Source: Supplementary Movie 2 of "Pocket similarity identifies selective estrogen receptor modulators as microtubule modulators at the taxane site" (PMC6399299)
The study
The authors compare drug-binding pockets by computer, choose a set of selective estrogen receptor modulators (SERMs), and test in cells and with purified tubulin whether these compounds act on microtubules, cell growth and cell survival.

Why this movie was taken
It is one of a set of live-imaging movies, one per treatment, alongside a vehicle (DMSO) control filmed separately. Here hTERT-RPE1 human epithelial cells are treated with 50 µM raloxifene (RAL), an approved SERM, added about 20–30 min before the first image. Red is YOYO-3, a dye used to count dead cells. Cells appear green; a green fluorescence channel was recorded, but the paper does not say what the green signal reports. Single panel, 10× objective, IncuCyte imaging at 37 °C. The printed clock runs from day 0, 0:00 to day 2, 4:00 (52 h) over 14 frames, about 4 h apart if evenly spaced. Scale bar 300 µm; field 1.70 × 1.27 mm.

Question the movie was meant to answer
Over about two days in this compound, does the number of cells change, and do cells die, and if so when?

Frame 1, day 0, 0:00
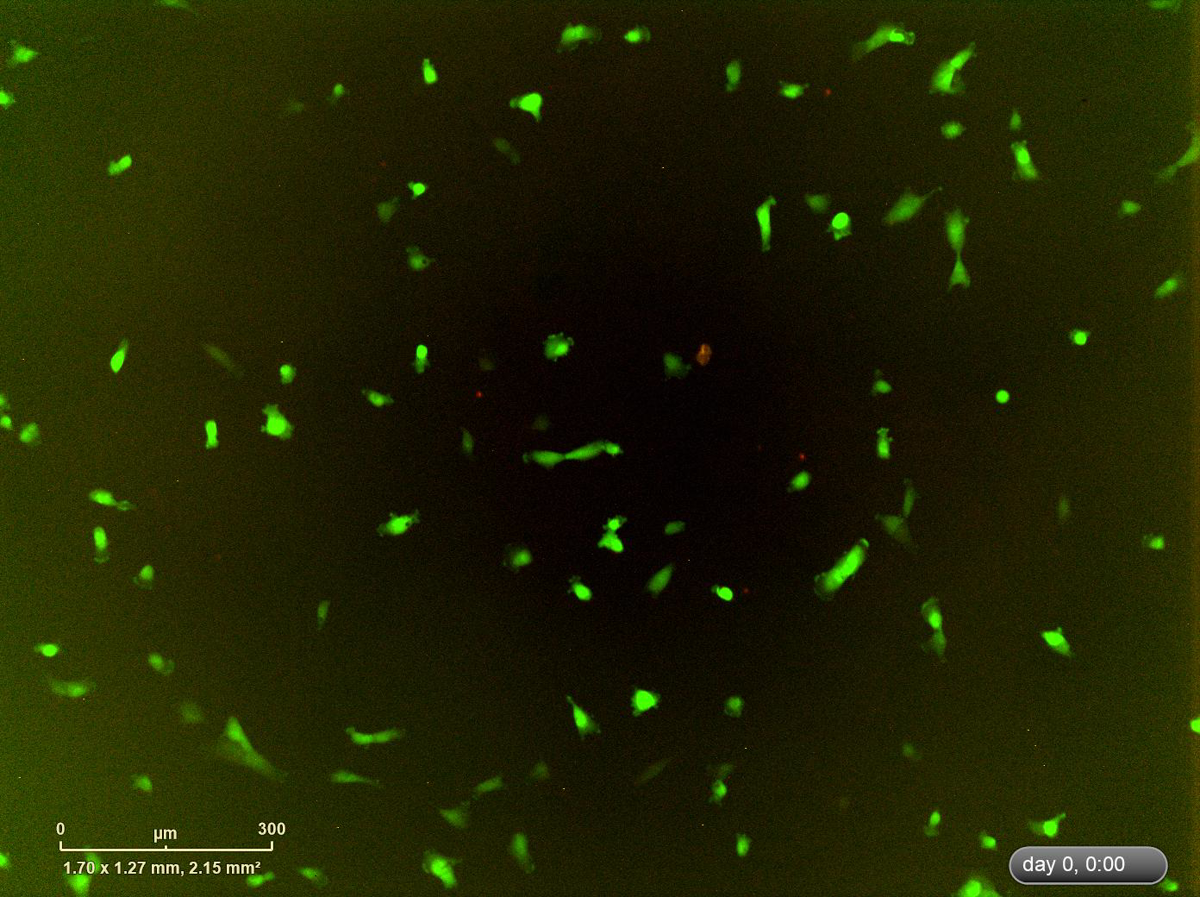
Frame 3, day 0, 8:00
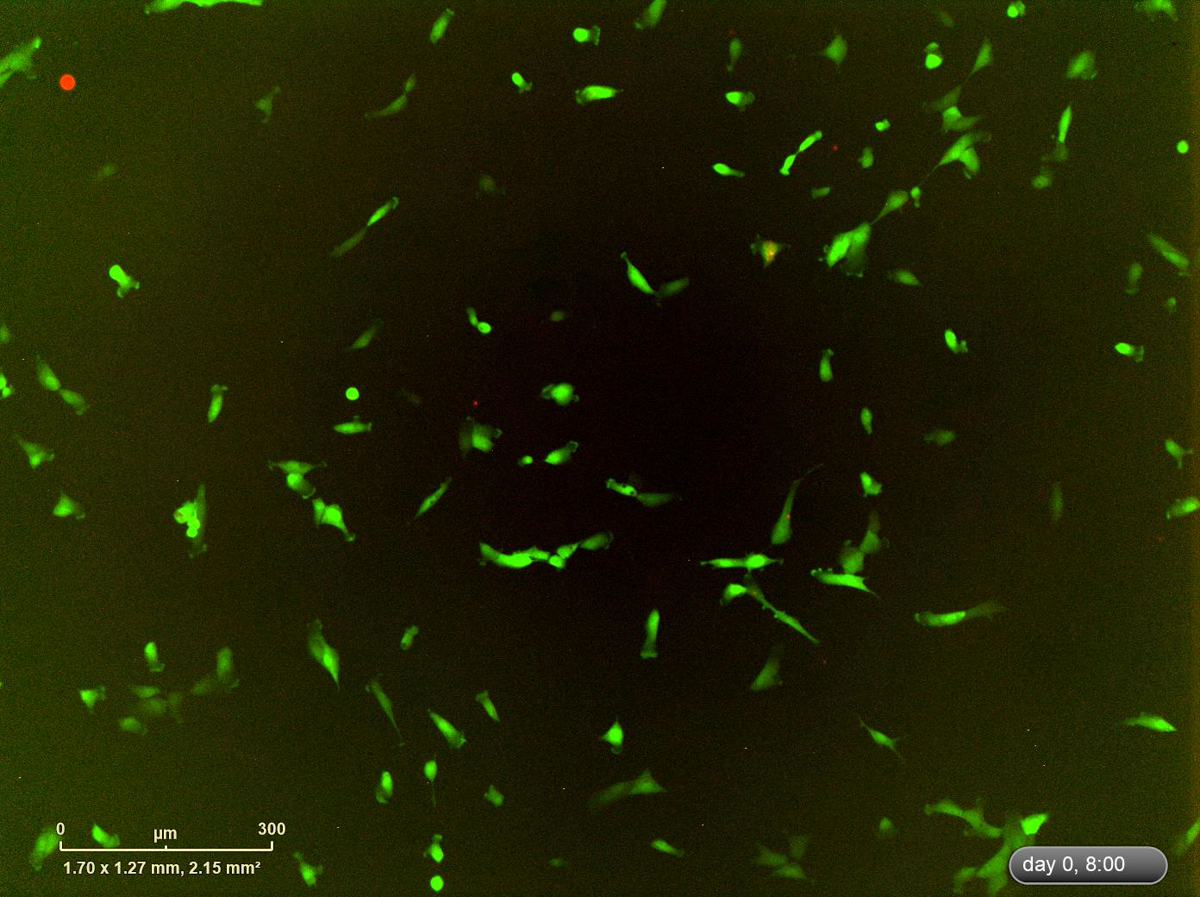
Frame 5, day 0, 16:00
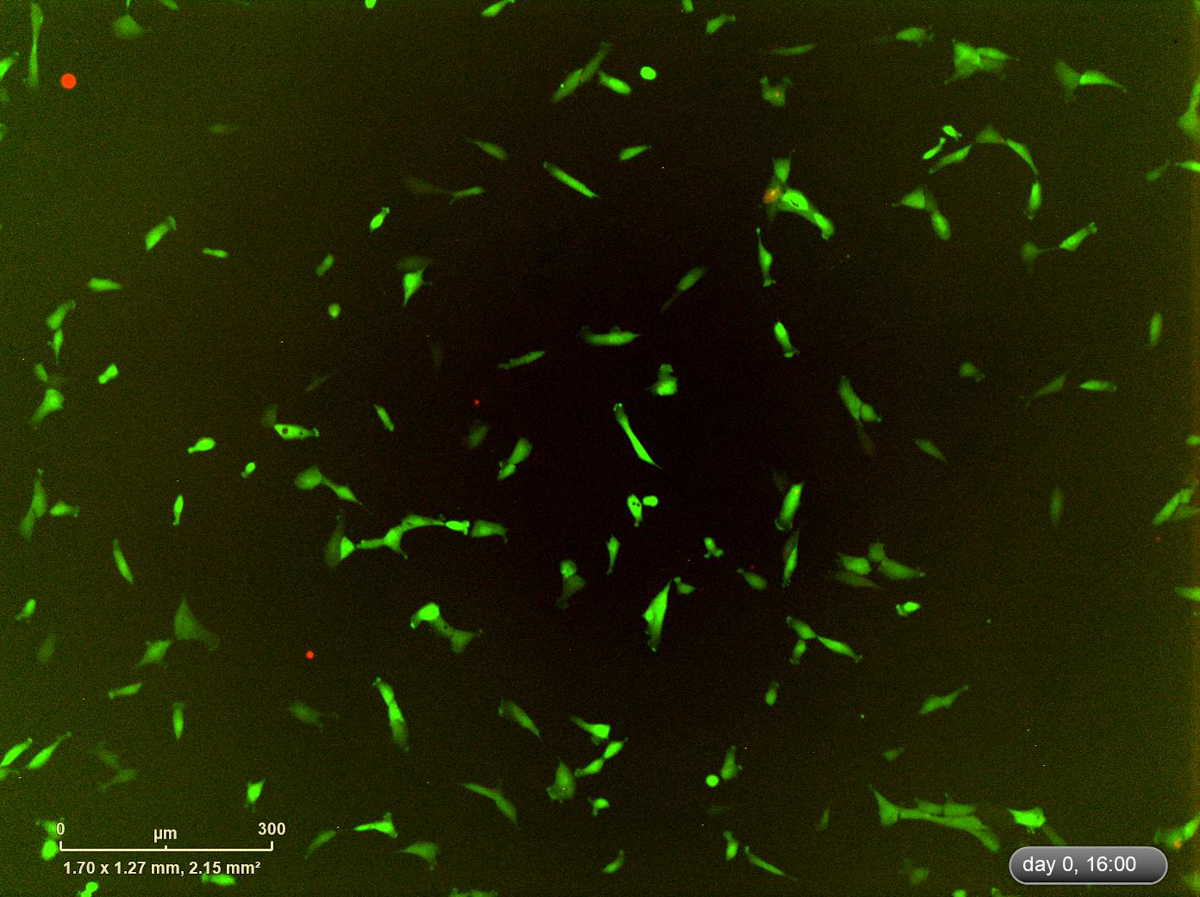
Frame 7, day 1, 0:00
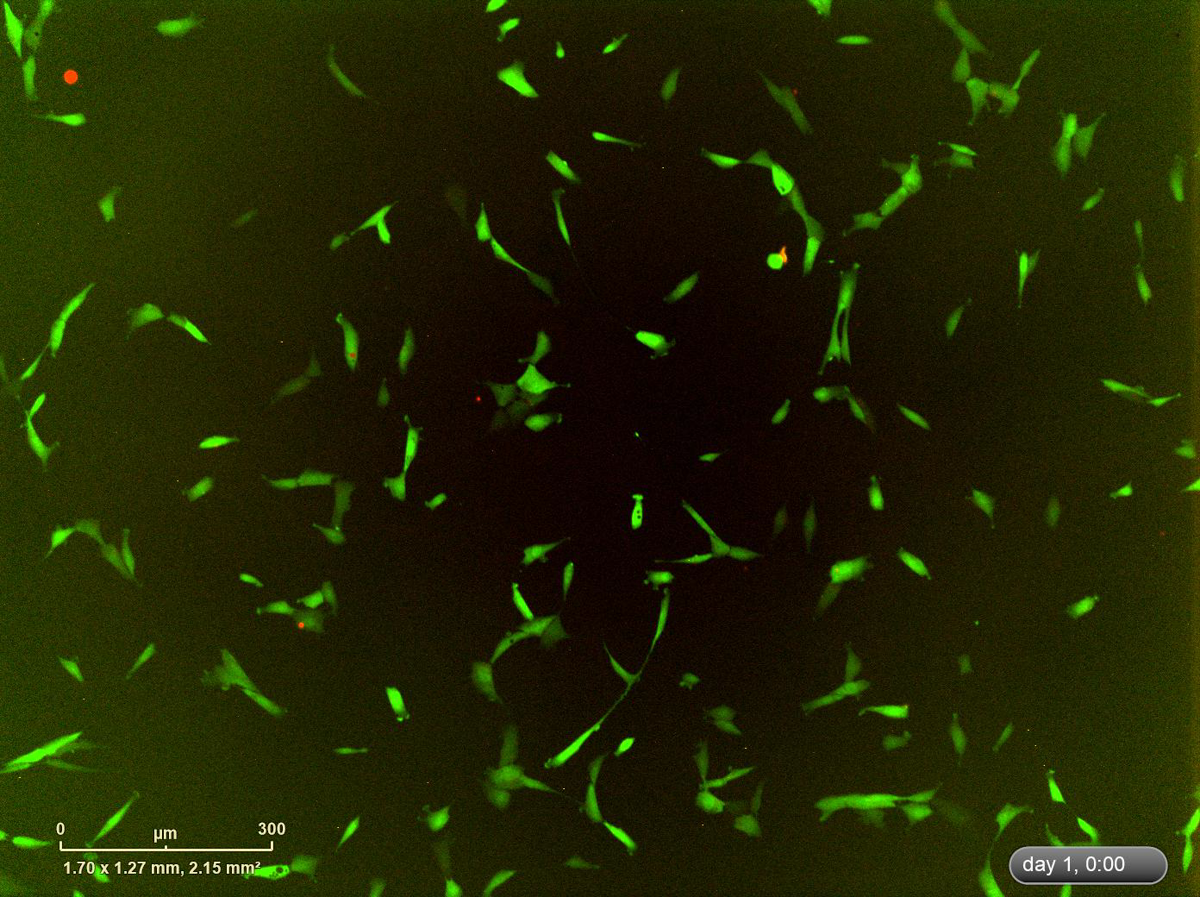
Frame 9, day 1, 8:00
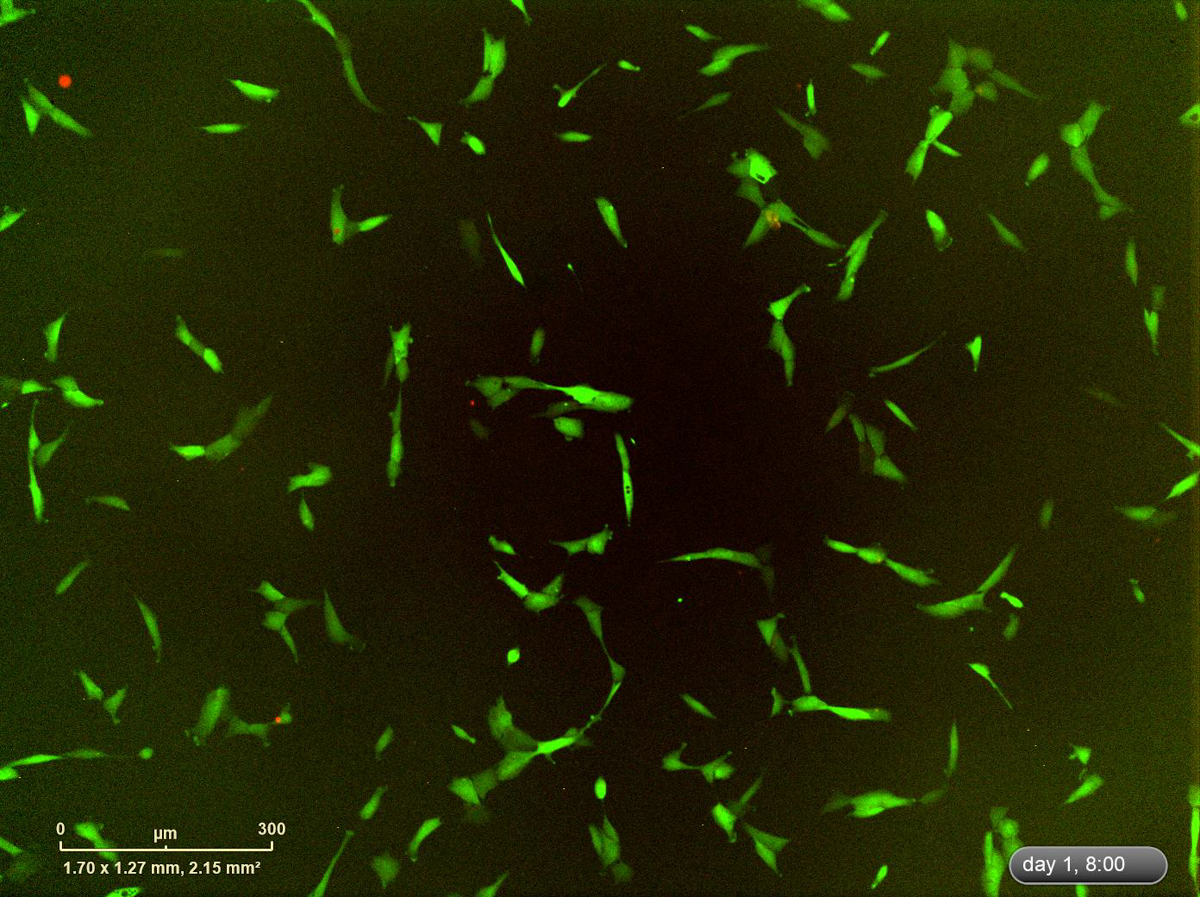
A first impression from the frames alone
A rise of less than one doubling followed by a plateau suggests that cells divide once and the daughters stop. Numbers rise about 1.7-fold by day 1, 0:00 and then show no clear step, while cells cover more area. An immediate block in every phase would not allow the rise. This pattern fits committed cells finishing a division and then arresting in the next G1. In p53-competent RPE1, mildly prolonged mitosis is known to arrest daughters through the mitotic stopwatch (53BP1-USP28-p53). So partial spindle disturbance could stall growth without a build-up of round cells, and scarcity of round cells at 4 h sampling does not exclude a microtubule route. Direct G1 inhibition or a metabolic brake would look the same.

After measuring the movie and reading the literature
Raloxifene cells grow for a day, then stop
In the one field filmed, cells given a high dose of raloxifene increase by less than one doubling in about a day and then stay level with few deaths; the paper plots this, and its authors told reviewers that such cells were not seen to divide a second time.

What cannot be shown comes first. Frames are 4 h apart, so no cell could be followed from mother to daughters, and nothing in the movie reports cell-cycle phase or p53. 'Divides once' is an inference from counts, and 'arrests in G1 by the mitotic stopwatch' is untested here.

The rise and plateau are real in the single raloxifene field. Automated counts go from 100 to 160 at day 1, 0:00, peak at 173 four hours later, and end at 155. Four thresholds agree: 1.60-1.70-fold, then 0.97-0.98-fold; a looser detector gives 1.9-fold and the same plateau. Cells cover more area as numbers stop. The vehicle field goes 134, 276, 515 by the same measure. Red objects remain 4-7 per frame, and Supplementary Fig 7 shows almost no dead cells at this dose at 24 or 48 h.

Some results weaken the division reading. In the first 4 h counts rise in every movie measured, by 14 to 31%, even in 5C6 where cells are dying, so some early increase is settling or focus. Without that step raloxifene cells gain about 1.4 to 1.5-fold. Round bright cells drop from 10 of 548 to 2 of 1283 cell-frames, but neither period differs significantly from vehicle. One cell appears to divide late, at about 40-48 h.

The source paper already has the finding. Fig 5a plots it, Supplementary Fig 6 shows it in confluence, and in the peer review file the authors say mitosis may be prolonged at 3-12 h, resolves, and no division was observed after the first. With that statement, I put 65% on 'about one division, then a stop' as the dominant behaviour.

Mechanism is open. RPE1 cells do stop in G1 through 53BP1, USP28 and p53 after prolonged mitosis, and TH588 does this in lung cancer cells. But the authors report no 2n accumulation and no G2/M arrest. That counts against both a diploid G1 arrest and a tetraploid one, and fits a stop spread over the cycle at least as well. Failed divisions occur, but their frequency is not given in what I read. The main text does not name p53 or USP28. So the observation is confirmed and already reported; the stopwatch explanation is a reasonable guess, about 15%, with no test here and one reported result against it.

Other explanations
(1) A stop not caused by mitosis, in several cell-cycle phases (general high-dose or other ER-independent effect). For: authors report neither 2n nor G2/M accumulation; sharp dose threshold, growth at 18.75-25 uM, plateau at 37.5-50 uM, death at 75 uM. Against: abnormal spindles in all mitotic cells after 3 h. A rise before the stop needs delay in drug action. About 45% as main cause of the stop; untested. (2) Cytokinesis failure, slippage, tetraploid arrest. For: mitotic failure in Supp Fig 8; authors suggest slippage. Against: no G2/M (4n) build-up reported; the few RAL cells in Supp Fig 1 after overnight drug appear to have one nucleus each, too few to exclude it. About 20%. (3) Division balanced by death. Against: 4-7 red objects per frame here, and near-zero YOYO-3 cells at 50 uM RAL at 24 and 48 h in Supp Fig 7; detached cells could be missed. About 5%. (4) The whole rise is settling or focus. For: 14-31% first-step rise in every movie measured. Against: RAL counts keep rising 117 to 173 from f2 to f8. About 10%. (5) Migration across the field edge: could shift counts by some percent, cannot explain 155 against 515. These rivals overlap and do not sum to one.

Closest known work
Nearest: PMC6399299 (source, opened with supplement and peer review file): same cells, drug, dose, plateau and one-mitosis statement; nothing left as new in the observation, only an untested p53 stopwatch label. PMC6789014 (opened): TH588, an unintended microtubule drug, prolongs mitosis and gives USP28- and p53-dependent G1 arrest in H460 cells; same logic, different drug and cells. PMC4946878 (opened): RPE1 cells with mitosis lengthened from about 30 to about 100 min arrest in G1 through 53BP1, USP28, p53 and p21; different trigger. PMC5745446 (abstract only): raloxifene kills ER-negative cancer cells through AhR; other route and outcome. PMC12316910 (abstract only): tetraploid cells arrested in G1 after bypass of mitosis; different trigger.

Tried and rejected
Component counts alone (96, 120, 95) suggested a fall, but touching cells merge, so maxima counts were used. The first round-cell detector (RAL 94 in f2-7, 36 in f8-14) counted polarised cells as round; replaced by a strict rule after looking at the crops, so that rule was chosen after seeing data. A check printed nothing; a check stopped before finishing 5C6 and LAS, completed for selected frames in a check. LAS maxima after death count debris. Two more late sequences (four-lobed cell at f8, round cell at f9) gave no clear daughter pair. The claim that RAL has fewer late round cells than DMSO was dropped: 2/1283 against 15/3313, p=0.18.

